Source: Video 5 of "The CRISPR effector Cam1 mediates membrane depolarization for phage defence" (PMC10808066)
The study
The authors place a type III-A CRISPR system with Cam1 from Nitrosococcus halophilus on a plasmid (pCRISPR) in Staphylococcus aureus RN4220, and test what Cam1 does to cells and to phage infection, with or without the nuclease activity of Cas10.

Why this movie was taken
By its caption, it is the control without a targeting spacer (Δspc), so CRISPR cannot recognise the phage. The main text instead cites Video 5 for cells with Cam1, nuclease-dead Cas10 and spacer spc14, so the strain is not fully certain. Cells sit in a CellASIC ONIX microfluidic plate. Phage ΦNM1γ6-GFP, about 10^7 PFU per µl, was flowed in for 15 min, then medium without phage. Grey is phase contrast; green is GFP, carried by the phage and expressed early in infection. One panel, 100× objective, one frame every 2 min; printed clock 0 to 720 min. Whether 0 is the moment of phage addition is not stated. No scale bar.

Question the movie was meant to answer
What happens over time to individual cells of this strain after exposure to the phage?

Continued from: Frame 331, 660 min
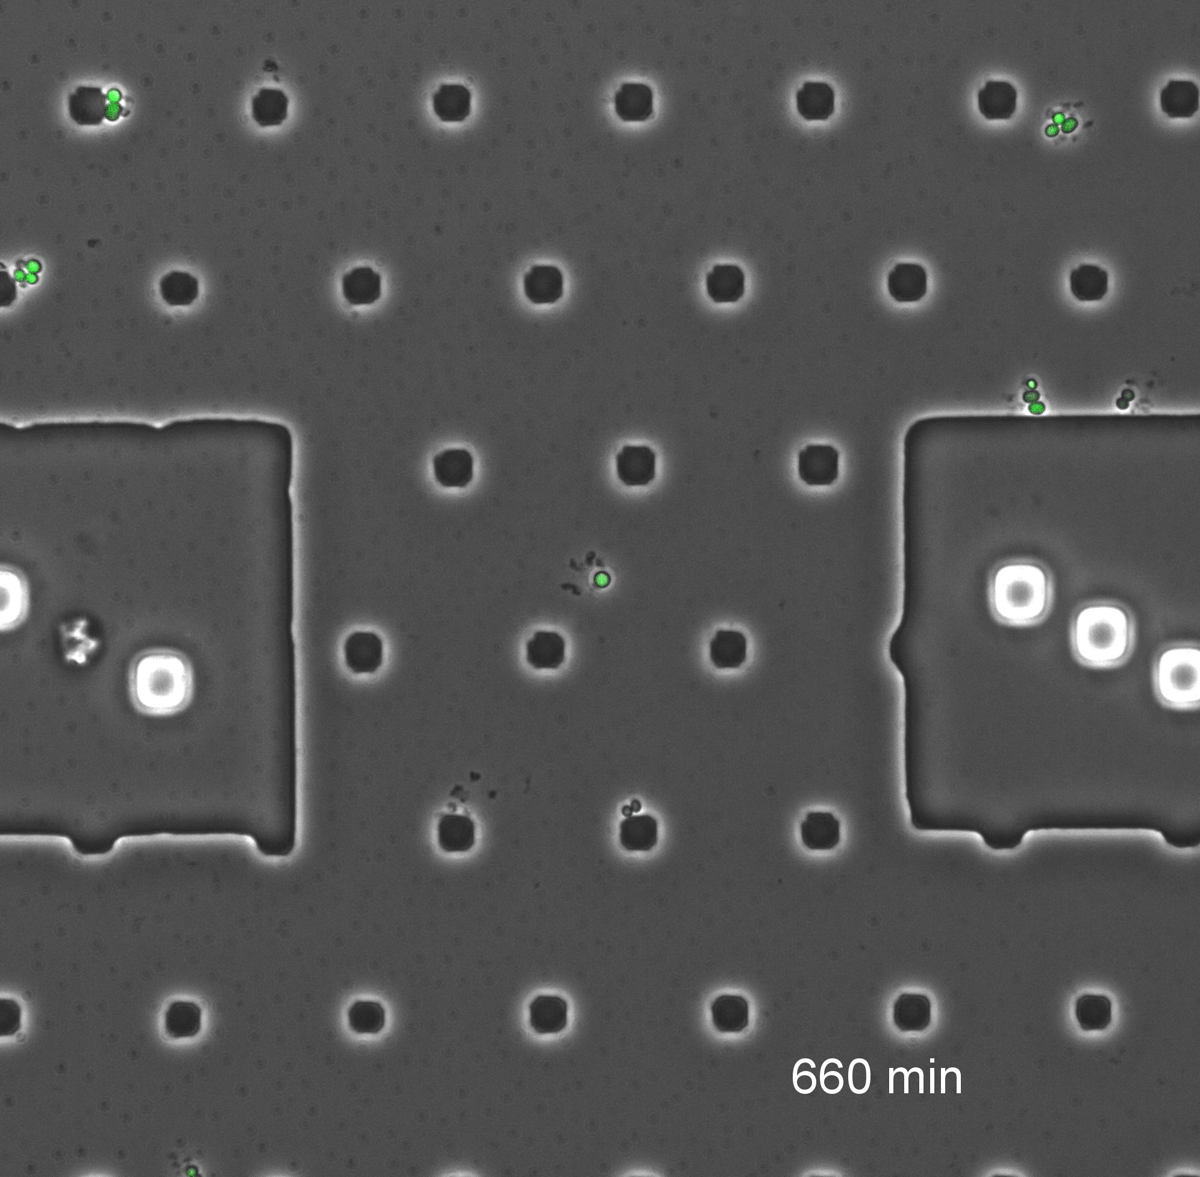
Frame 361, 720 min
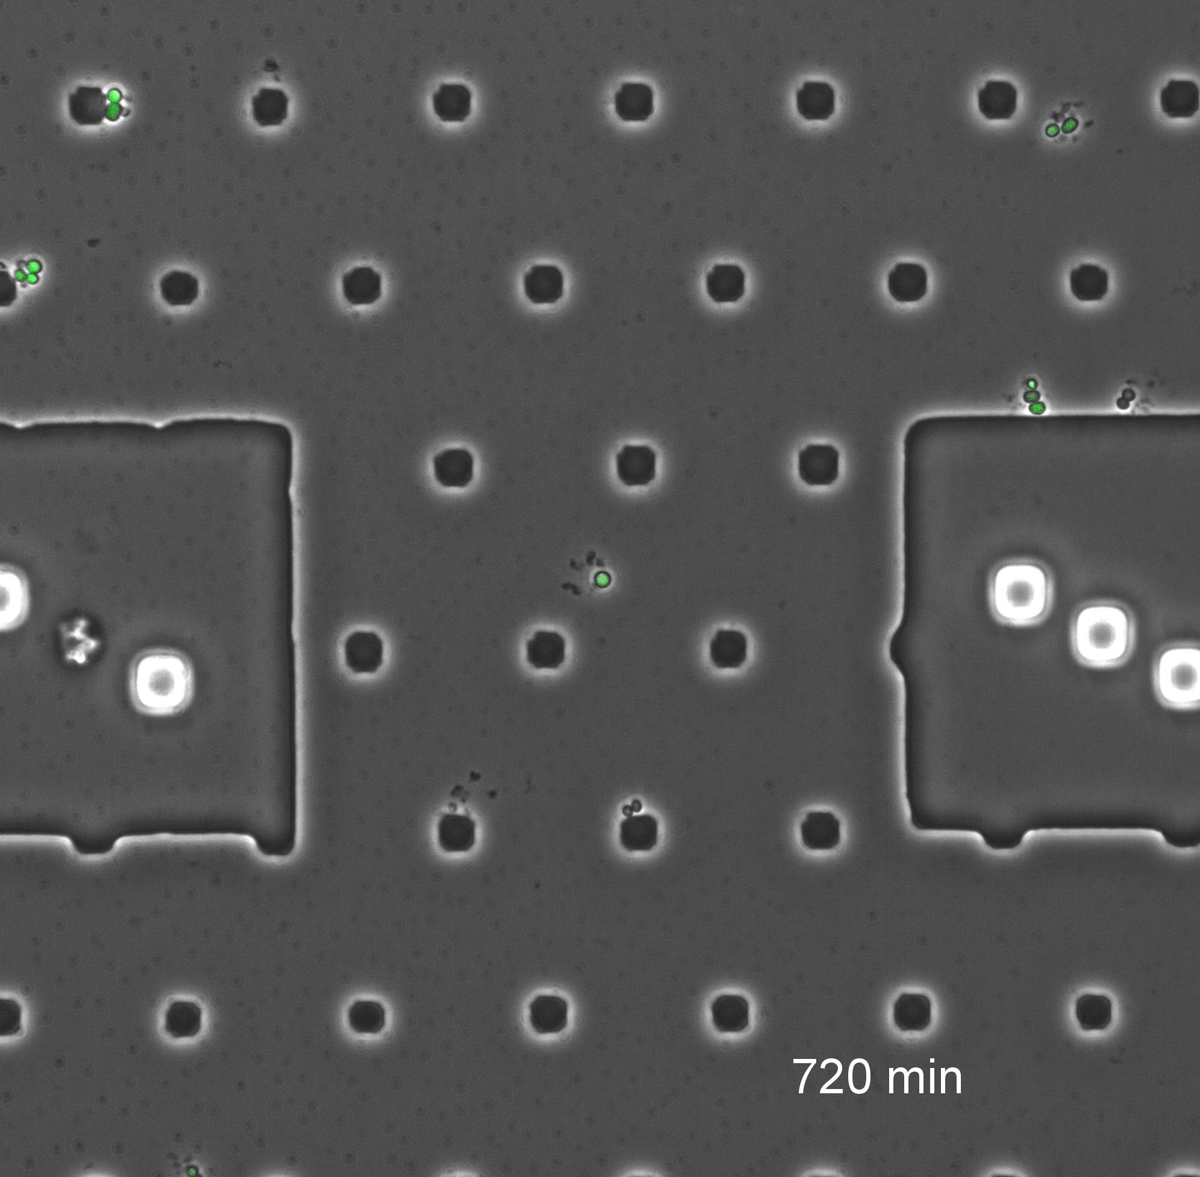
Infected cells still fail one at a time, even this late. The brightest of three fluorescent cocci in the top-right group condenses, turns briefly brighter, then loses its GFP between 690 and 692 min, about ten hours after phage expression began there. It leaves a dark remnant, while the two beside it keep their bodies and their GFP. Loss confined to one cell again fits envelope rupture, by slowly accumulated phage lysis proteins or by the autolysins of an already dead cell.

The upper-left, left-edge and left wall cocci and the lone open-field cell keep their bodies and fade slightly together, and no lineage has resumed division.

Over the whole movie, the cells grew, expressed phage genes widely, and more than half lysed within about two hours of first GFP, leaving non-growing survivors. Infection without recovery is what the Δspc control should show, since CRISPR cannot recognise the phage. It does not settle the strain: in the companion movie captioned spc14 with nuclease-dead Cas10 at the same dose, GFP is lost even more completely. Either Cam1 alone saves few cells at this dose, or the two labels are exchanged, as the main text's citation would allow.

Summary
*S. aureus* cells here meet a phage that carries GFP, so fluorescence reports early phage gene expression. In a targeting strain, phage RNA recognition would lead to cyclic oligoadenylate signalling and Cam1 activation. Without a matching spacer, that alarm should stay silent.

The cocci first grew and divided, unevenly between lineages, with no GFP through 78 min. Companion movies label phage from 60 to 74 min, so the first hour is probably growth before infection. GFP appeared in several separate groups at 80 to 86 min, as a shared phage pulse would produce, and visible division then largely stopped. Lysis began at 106 min: single cells lost GFP abruptly and collapsed, as expected if holin and endolysin rupture the envelope. The earliest-expressing groups had mostly burst by 160 to 212 min. The upper-left group first expressed GFP only at about 128 min, perhaps from progeny phage.

A minority kept GFP for hours without visible division, fading slowly together. Isolated losses continued to 692 min, and no lineage regrew by 720 min.

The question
After exposure, nearly all cells expressed phage genes and stopped dividing; more than half lysed by 212 min, while a minority remained intact and fluorescent but did not recover. The movie answers clearly what became of the cells' growth and GFP: compare 68 min (growing, dark), 160 min (remnants beside fluorescent cells), 414 min and 720 min (few, non-growing survivors).

It does not identify the strain. Lysis without recovery is expected of the captioned Δspc control. However, the companion movie captioned spc14 with nuclease-dead Cas10, at the same phage dose, also ends without regrowth and loses GFP faster: its fluorescent area is about a quarter of peak at 200 min, against about half here. In related work, another membrane CARF effector acting with spc14 but without Cas10 nuclease protected cultures at low but not at high phage dose (PMC12715507), so Cam1 alone might also fail here. The two labels may instead be exchanged, as the main text's citation would allow; one field per strain cannot decide. Neither Cam1 activity, membrane potential nor viability is visible.

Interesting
1. When a group first expressed phage genes seems linked to fate. The open-field, right-hand wall and post-column groups, lit by 84 min, went from about 30 cocci to three by 212 min, whereas the left-edge and upper-left groups, first lit at 92 and 128 min, lost one of eight. Slow growth alone does not explain this, because the upper-left coccus divided twice before it lit up. Later infection, fewer phage per cell or waning host activity could. Confidence is low to moderate, with few groups. Tracking many lineages with a growth-rate or ribosome reporter and counted phage doses would test it.

2. Some infected cells held GFP for about ten hours. Phage development may have stalled, or dead cells may simply retain GFP. The persistence is clear; its cause is not. Membrane-potential and permeability dyes, late-gene reporters and regrowth tests, alongside a strain without Cam1, would separate these.

3. GFP escapes before the cell body collapses. A left wall cell was dark but compact at 224 min and in fragments by 226 min, and a top-right cell was dark at 342 min but faded to a faint shell only over about 10 min. Leakage may precede wall collapse. These are few cells at 2-min sampling, so confidence is modest. Faster imaging with a permeability dye and holin or endolysin mutants would test the order.

